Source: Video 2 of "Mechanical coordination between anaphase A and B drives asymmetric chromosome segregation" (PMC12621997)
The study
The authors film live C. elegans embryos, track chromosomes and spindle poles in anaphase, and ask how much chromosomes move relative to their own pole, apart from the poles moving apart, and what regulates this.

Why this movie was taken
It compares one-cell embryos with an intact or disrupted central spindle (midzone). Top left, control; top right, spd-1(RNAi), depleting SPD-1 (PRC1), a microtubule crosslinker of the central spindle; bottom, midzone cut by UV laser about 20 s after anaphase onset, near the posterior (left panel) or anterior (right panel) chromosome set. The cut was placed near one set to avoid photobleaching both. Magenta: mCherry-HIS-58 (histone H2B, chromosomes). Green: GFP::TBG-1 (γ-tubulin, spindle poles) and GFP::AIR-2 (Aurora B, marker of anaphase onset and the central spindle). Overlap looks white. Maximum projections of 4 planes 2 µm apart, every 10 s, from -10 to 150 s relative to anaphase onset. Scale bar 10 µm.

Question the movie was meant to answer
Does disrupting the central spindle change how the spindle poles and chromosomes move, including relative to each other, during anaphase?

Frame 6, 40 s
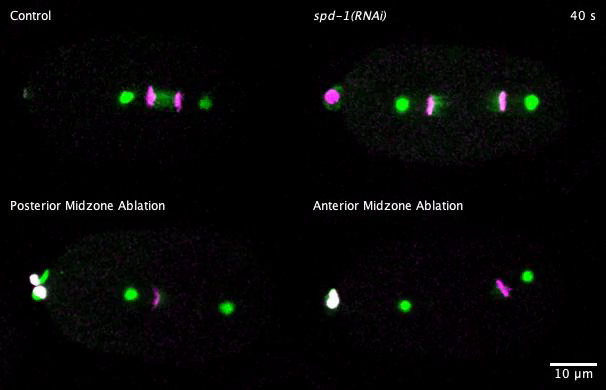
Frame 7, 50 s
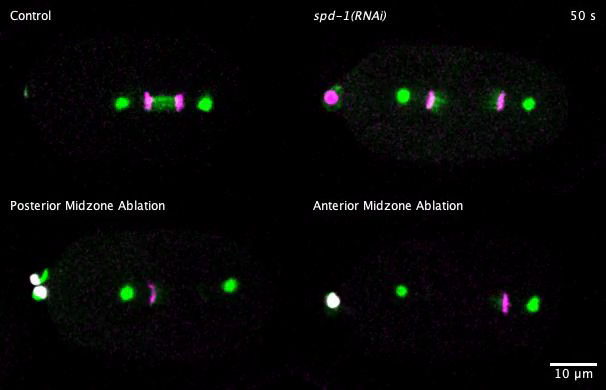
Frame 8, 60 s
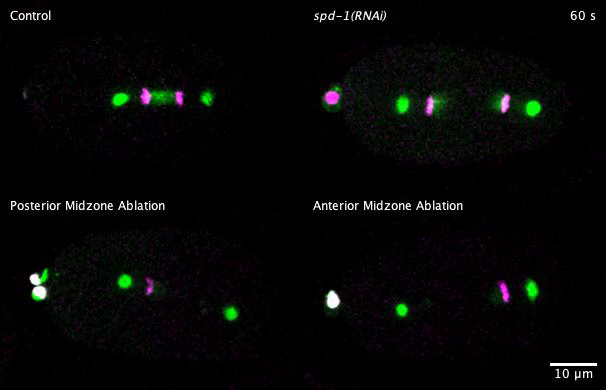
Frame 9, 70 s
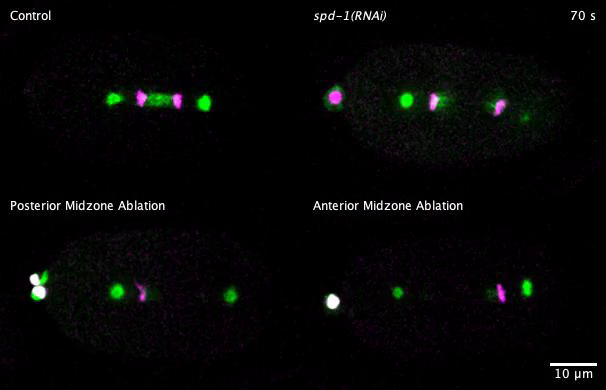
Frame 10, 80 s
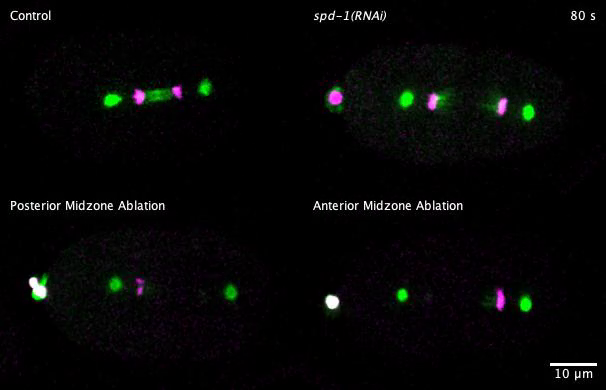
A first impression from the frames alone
Polar bodies rearrange during late anaphase, possibly because the zygote turns inside its eggshell. Frames: in the anterior-ablation embryo the two polar-body spots merge by about 50 s. From 100 s a second spot emerges and slides along the anterior periphery, from roughly 4 µm away at 110 s to roughly 8 µm at 150 s, while the other stays put. In the posterior-ablation embryo the two separate spots become one elongated spot between 70 and 80 s. In spd-1(RNAi) the polar body brightens at about 40–100 s and is gone by about 130 s. Established: the first polar body is held in the eggshell layers and the second lies against the embryo, and a handed whole-zygote rotation in anaphase has been described. Inference: the stationary spot marks the shell and the moving spot reports the cell surface, so rotation or cortical flow proceeds with a cut or SPD-1-depleted midzone. If the cell turns about its long axis, the spindle's rocking plane may also turn relative to the imaging plane, which would affect every projected distance in the study.

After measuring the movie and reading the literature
Loose polar body slides past a fixed one
In one worm zygote out of four filmed, a small loose polar body clearly slides about 10 µm over the front of the dividing cell past a fixed one, as expected from the published finding that the second polar body is mobile and the first is not.

When the C. elegans zygote divides, two polar bodies from meiosis lie at its front end. The reader saw them rearrange during late anaphase and proposed that the zygote turns inside its shell. No movie carries a marker of the shell, membrane or cortex, so the cause could not be tested.

The rearrangement is real, but the clear case is one embryo of four. After the anterior cut, one spot stays still. A smaller one starts 2.8 µm above it, overlaps it at 50-90 s, emerges below at 100 s and ends 8.0 µm away, a net 10.6 µm, with no drift of the embryo. After the posterior cut the two spots close from 2.8 to 1.3 µm, then part again to about 1.8 µm. In spd-1(RNAi) a single spot brightens about twelvefold and disappears while the chromosome signal does not follow. The control shows a weak flare at 30-60 s. An uncut two-cell embryo shows a polar body travelling over AB at the next division. Some polar-body change thus occurs without a cut, but the two-spot slide was not seen in an uncut zygote.

The nearest known work explains the clear case: the first polar body is immobilized in the eggshell and the second is mobile in the layer beside the embryo (PMC5603424). The small moving spot is then probably the second. In the posterior-cut embryo the approaching spot is the outer one, which speaks against that identity there.

Surface flow is a plausible motor. After 100 s the spot moves away from the tip at 6-10 µm/min, near published cortical flow of 6 µm/min. Against flow alone, it is much slower before 90 s, first shifts slightly anteriorly, and almost stops at 130-140 s. Passive drift remains possible.

Pure turning about the long axis fits poorly. The spot changes axial position by about 3 µm, and goes from 0.3 to 9.9 µm from the projected midline; on one orbit it would have started out of the imaged slab. Turning may still contribute, since whole-cell rotation before the first cytokinesis is published (PMC7394549) and spd-1(RNAi) zygotes keep normal pole-to-equator flow (PMC6803361). That it spoils the paper's distances is not shown: one pole still rocks in-plane at 80-110 s, but depth was not measured.

The source text searched, and the figures of this experiment, do not report it. What is left as new is one example of the slide after a midzone cut. I score it as known biology with low interest.

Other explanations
1. Pure turning of the zygote about its long axis (the reader's lead): about 15% as sole cause; as a contributor it cannot be excluded. For: published whole-cell rotation before P0 cytokinesis (PMC7394549); in spd-1(RNAi) and control a spot seems to enter and leave the imaged slab. Against: such turning keeps axial position constant, yet x goes 336, about 331-332, then 346 px (about 3 µm). The spot lies 0.3 µm from the projected midline at 0 s and 9.9 µm from it at 150 s; on one orbit of that radius it would have been about 10 µm deep at 0 s, outside a slab 6 µm between outer planes, yet it was bright and sharp. Depth was not measured, and the overlapped fits are weak.
2. Passive drift of a loose polar body: about 25%. For: one embryo, uneven speed, near stop at 130-140 s, partial reversal in the posterior-ablation embryo, no surface marker. Against: one direction over about 10 µm in the anterior-ablation embryo.
3. Stage drift, defocus or bleaching: under 5% (stable reference spot, midline and chromosome signal).
4. Laser or RNAi damage: about 5%. Changes also occur in the control and in an uncut two-cell embryo, but neither shows the same two-spot slide.
5. Turning that spoils the paper's distances: not shown. The posterior pole of the anterior-ablation embryo still rocks in-plane at 80-110 s (y 303.7, 287.6, 298.1, 284.7); tilt in depth could not be measured.

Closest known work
Nearest: PMC5603424 (opened), eggshell review. Same: first polar body immobilized in the CPG layer, second mobile in the peri-embryonic layer, with high mobility in early development. Differs: no anaphase timing or cut midzone in the passages read. Left as new: one example of the slide, timed to anaphase, after a midzone cut.
PMC7394549 (opened): whole-cell rotation before P0 cytokinesis, net-rotating P0 flow. Differs: cortical markers, intact midzone.
PMC6803361 (opened): longitudinal flow 6-6.5 µm/min (n=5); rotational flow added under compression; normal pole-to-equator flow in spd-1(RNAi). Differs: no polar-body readout or midzone cut in the passages read.
PMC11194556 (opened): the whole two-cell embryo can rotate inside the shell during AB division, as Video 4 may show.
PMC11581207 (opened): later engulfment of the second polar body, normally by AB blastomeres.
Schonegg et al. 2014 and Bolková & Lanctôt 2016: known only as cited in these papers, not opened.

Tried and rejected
Threshold areas could not separate overlapping spots; two-Gaussian fits were used but remain weak at 50-90 s. The background outline is distorted at the tip by the saturated spots and was used only for the midline and approximate edge. Video 1 could not be used because its camera rotates. Handedness was not scored: depth, and the side facing the objective, are unknown. Cytoplasm texture was judged too noisy and was not tracked, so no independent landmark of turning was measured.

